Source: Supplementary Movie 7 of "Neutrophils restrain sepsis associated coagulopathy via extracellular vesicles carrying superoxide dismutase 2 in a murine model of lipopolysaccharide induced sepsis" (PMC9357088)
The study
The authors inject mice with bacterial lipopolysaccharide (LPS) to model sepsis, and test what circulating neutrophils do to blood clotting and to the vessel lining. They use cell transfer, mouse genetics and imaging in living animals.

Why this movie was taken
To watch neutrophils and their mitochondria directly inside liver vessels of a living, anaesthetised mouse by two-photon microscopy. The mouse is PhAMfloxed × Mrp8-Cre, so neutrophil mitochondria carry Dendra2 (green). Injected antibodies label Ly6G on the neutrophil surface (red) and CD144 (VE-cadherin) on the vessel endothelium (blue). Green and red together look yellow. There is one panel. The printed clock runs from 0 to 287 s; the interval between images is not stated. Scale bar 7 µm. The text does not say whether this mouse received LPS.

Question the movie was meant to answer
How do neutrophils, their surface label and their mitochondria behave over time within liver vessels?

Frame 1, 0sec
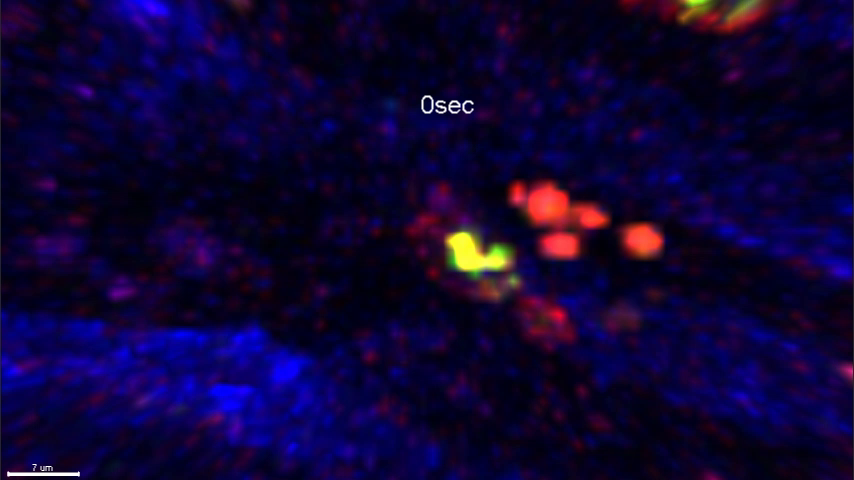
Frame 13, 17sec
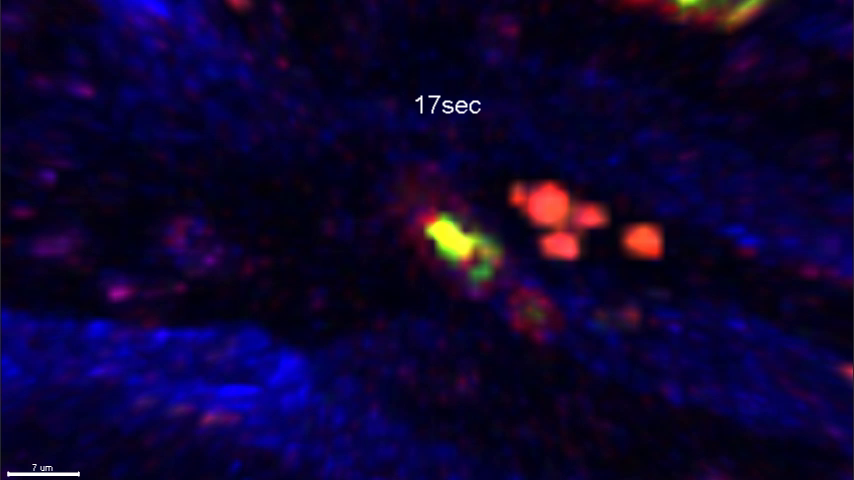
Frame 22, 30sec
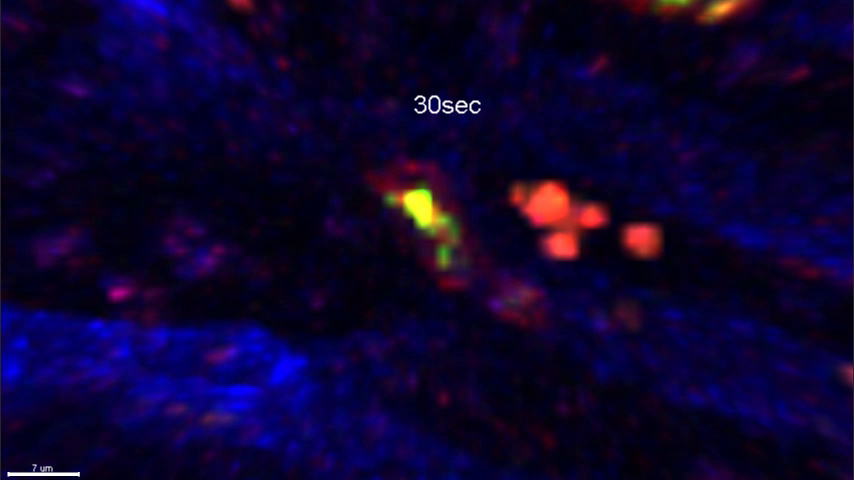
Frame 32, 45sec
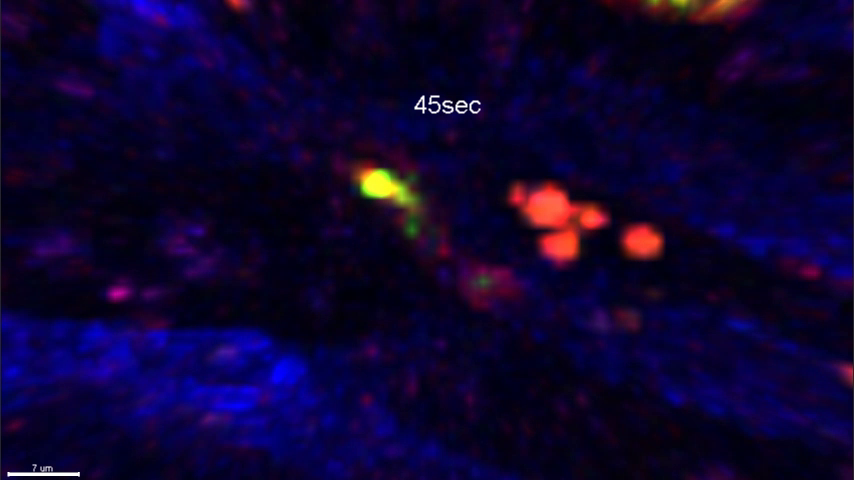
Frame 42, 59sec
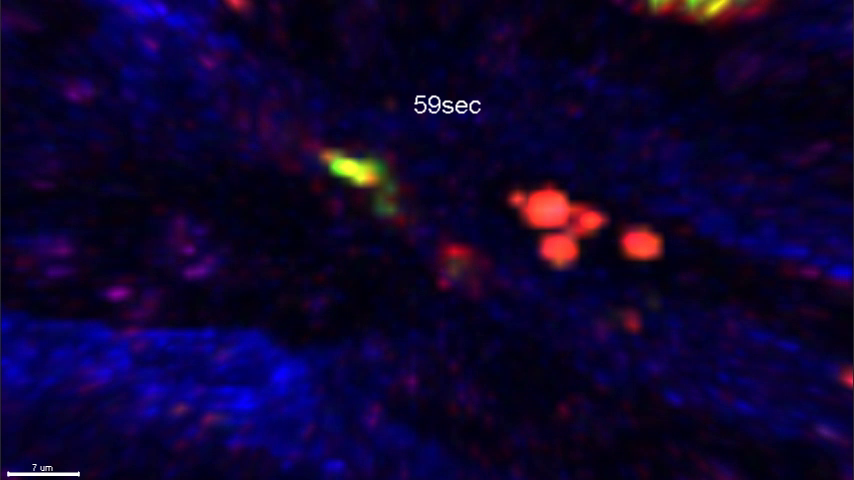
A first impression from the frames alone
A very large (about 5 µm) Ly6G-rimmed piece containing mitochondria is drawn out of a crawling neutrophil's rear and left in the vessel. Seen: Ly6G runs through a neck into a rear bulge with weak Dendra2. The neck becomes a beaded strand, is nearly lost by 55–59 s, and the bulge rounds up with a Dendra2 core that persists to the end. Known: migrasomes are usually smaller (up to about 3 µm, cited in the notes). Inference: a 5 µm sphere would hold roughly 65 µm³, perhaps a tenth of a neutrophil. Loss of a uropod-sized anucleate fragment, a 'cytoplast', is then as plausible as vesicle release. Such a piece could carry membrane and mitochondria as a motile or clot-active unit. A second small cell that was only touching is not excluded.

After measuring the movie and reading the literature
Neutrophil sheds a mitochondria-bearing sac that keeps moving
In one event, a neutrophil crawling in a liver vessel trails a rounded, mitochondria-containing sac about 3–4.5 µm wide; the paper already illustrates this as vesicle release, but the sac follows the cell for about a minute and a half, then drifts back and jumps, so it is not simply dropped in place.

What cannot be tested comes first. There is one event, no nuclear or clonal label and no z-stack, and the rear bulge is already present in the first image. Its origin from this cell, its scission and its lack of a nucleus are therefore inferred.

What is seen: a neutrophil crawls along a liver vessel with a smaller rounded body behind it. The body has a Ly6G rim and a weak mitochondrial core. Red peaks away from the centre and green at it, which bleed-through would not give. Faint red joins the two. In 16 of 17 images from 54 to 131 s, it exceeds six parallel control lines in a strip neither object had just swept. The strand therefore outlasts the 55–59 s given by the first reader, though it is patchy. Earlier than that, the neck may be partly smear, because the movie holds about 60 images that behave like a three-to-four-image running average.

The size claim shrinks. The outer width is 4.8 µm, but the rim peaks at 2.7 µm and the smallest puncta are about 1 µm wide. I infer 3–4.5 µm, overlapping the 2–4 µm vesicles the authors isolated. Size alone no longer favours a cytoplast.

Nor is the body simply left. It moves 10.0 µm in 58 s, on nearly the cell's heading, while the cell moves 14.1 µm. Both slow at about 90 s. That suits towing on a stretchy link, but step-by-step coupling is not established: a correlation of 0.73 is matched by 8% of shifted controls, and it is 0.18 in the later window. My first idea, release at 58 s, failed this test. The body later drifts back 4.6 µm and hops 7.4 µm as one body blurred in time; signal is conserved between the two sites in that hop, but not in an earlier partial excursion. Flow is unlabelled, so tether, flow and wall contact remain open.

Movie 6 shows a strand and small deposits but no comparable body: 0 of 1.

The paper already presents this event. Fig. 5d arrows this body as a vesicle released by a migrating neutrophil; Fig. 6e gives the TSPAN9 blot. The nearest outside report has liver neutrophil vesicles that sometimes move along endothelium.

Verdict: one large vesicle shed from the rear, about 72% likely. What is left as new is its path and the lasting faint link. Nothing follows about sepsis, since LPS status is unknown.

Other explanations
Together with the best explanation these sum to 100%.
- Separate small body that only touched the cell (older vesicle or out-of-plane piece of another neutrophil), about 15%. FOR: distinct at time 0; weak Dendra2; moves independently later. AGAINST: bridge, shared early heading and matched slowing.
- Cytoplast-like, uropod-sized anucleate fragment, about 10%. FOR: outer width 4.8 µm exceeds the usual 3 µm migrasome limit; it moves. AGAINST: blur-allowed size overlaps the paper's 2–4 µm vesicles; no polarised shape. No nuclear dye, so not excluded; size alone cannot separate it from a migrasome.
- Display artefact, about 3%. Temporal averaging explains the doubled images at frames 159–183 and may add to the early neck, but not a body lasting all 60 images.
- Cause of the movement (separate question): tether, flow, loosened wall contact or the body's own motility. Flow is unlabelled. The debris does not move but is stuck, so it controls for stage drift and not for flow. A second small body gave no usable control because my window cut it.

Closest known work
Nearest: PMC9357088 (source; opened), which shows this very event. Left as new: the path after separation, the long faint bridge, and the corrected size, from one event.
Nearest outside it: PMC10897202 (opened, passages): real-time release of Ly6G vesicles by polarised neutrophils in mouse liver; most stay still, some move along the endothelium. It cuts vesicles at 3 µm and treats larger ones as aggregates. Same: release and movement. Differs: no mitochondrial label or towing in the passages read.
- PMC11251984 (opened, passages): neutrophil migrasomes in mouse liver by Ly6G, with a mitochondrial marker, TSPAN9-dependent; about 1 µm.
- PMC11473597 (opened, passages): review; migrasomes 0.5–3 µm on retraction fibres; neutrophil mitocytosis (Jiao 2021, not opened).
- PMC7806483 (opened, passages): detached uropods as trails in vitro; 50–600 nm.
- PMC13419584 (preprint, opened, passages): motile anucleate neutrophils in lung capillaries; whole-cell bodies, not a shed rear piece.
- PMC10431918 (opened, passages): uropod elongation and detachment at extravasation; no such body in the passages read.

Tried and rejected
- Release at ~58 s with the body slowing as the bridge fades (my first draft): rejected; the speed break is at 92 s, and the bridge is detectable to ~131 s.
- Two bodies at frames 159–183: rejected for the final hop only; signal in the first excursion was not conserved at the two sites.
- Core as red bleed-through: rejected by opposite radial profiles.
- Stage drift: rejected; debris moves about 1 µm or less.
- Speed coupling of cell and body: not established.
- Early neck in an unswept strip: not testable.
- Second small body as motion control: unusable.
- First tracker lost the body at frames 183–186; replaced.

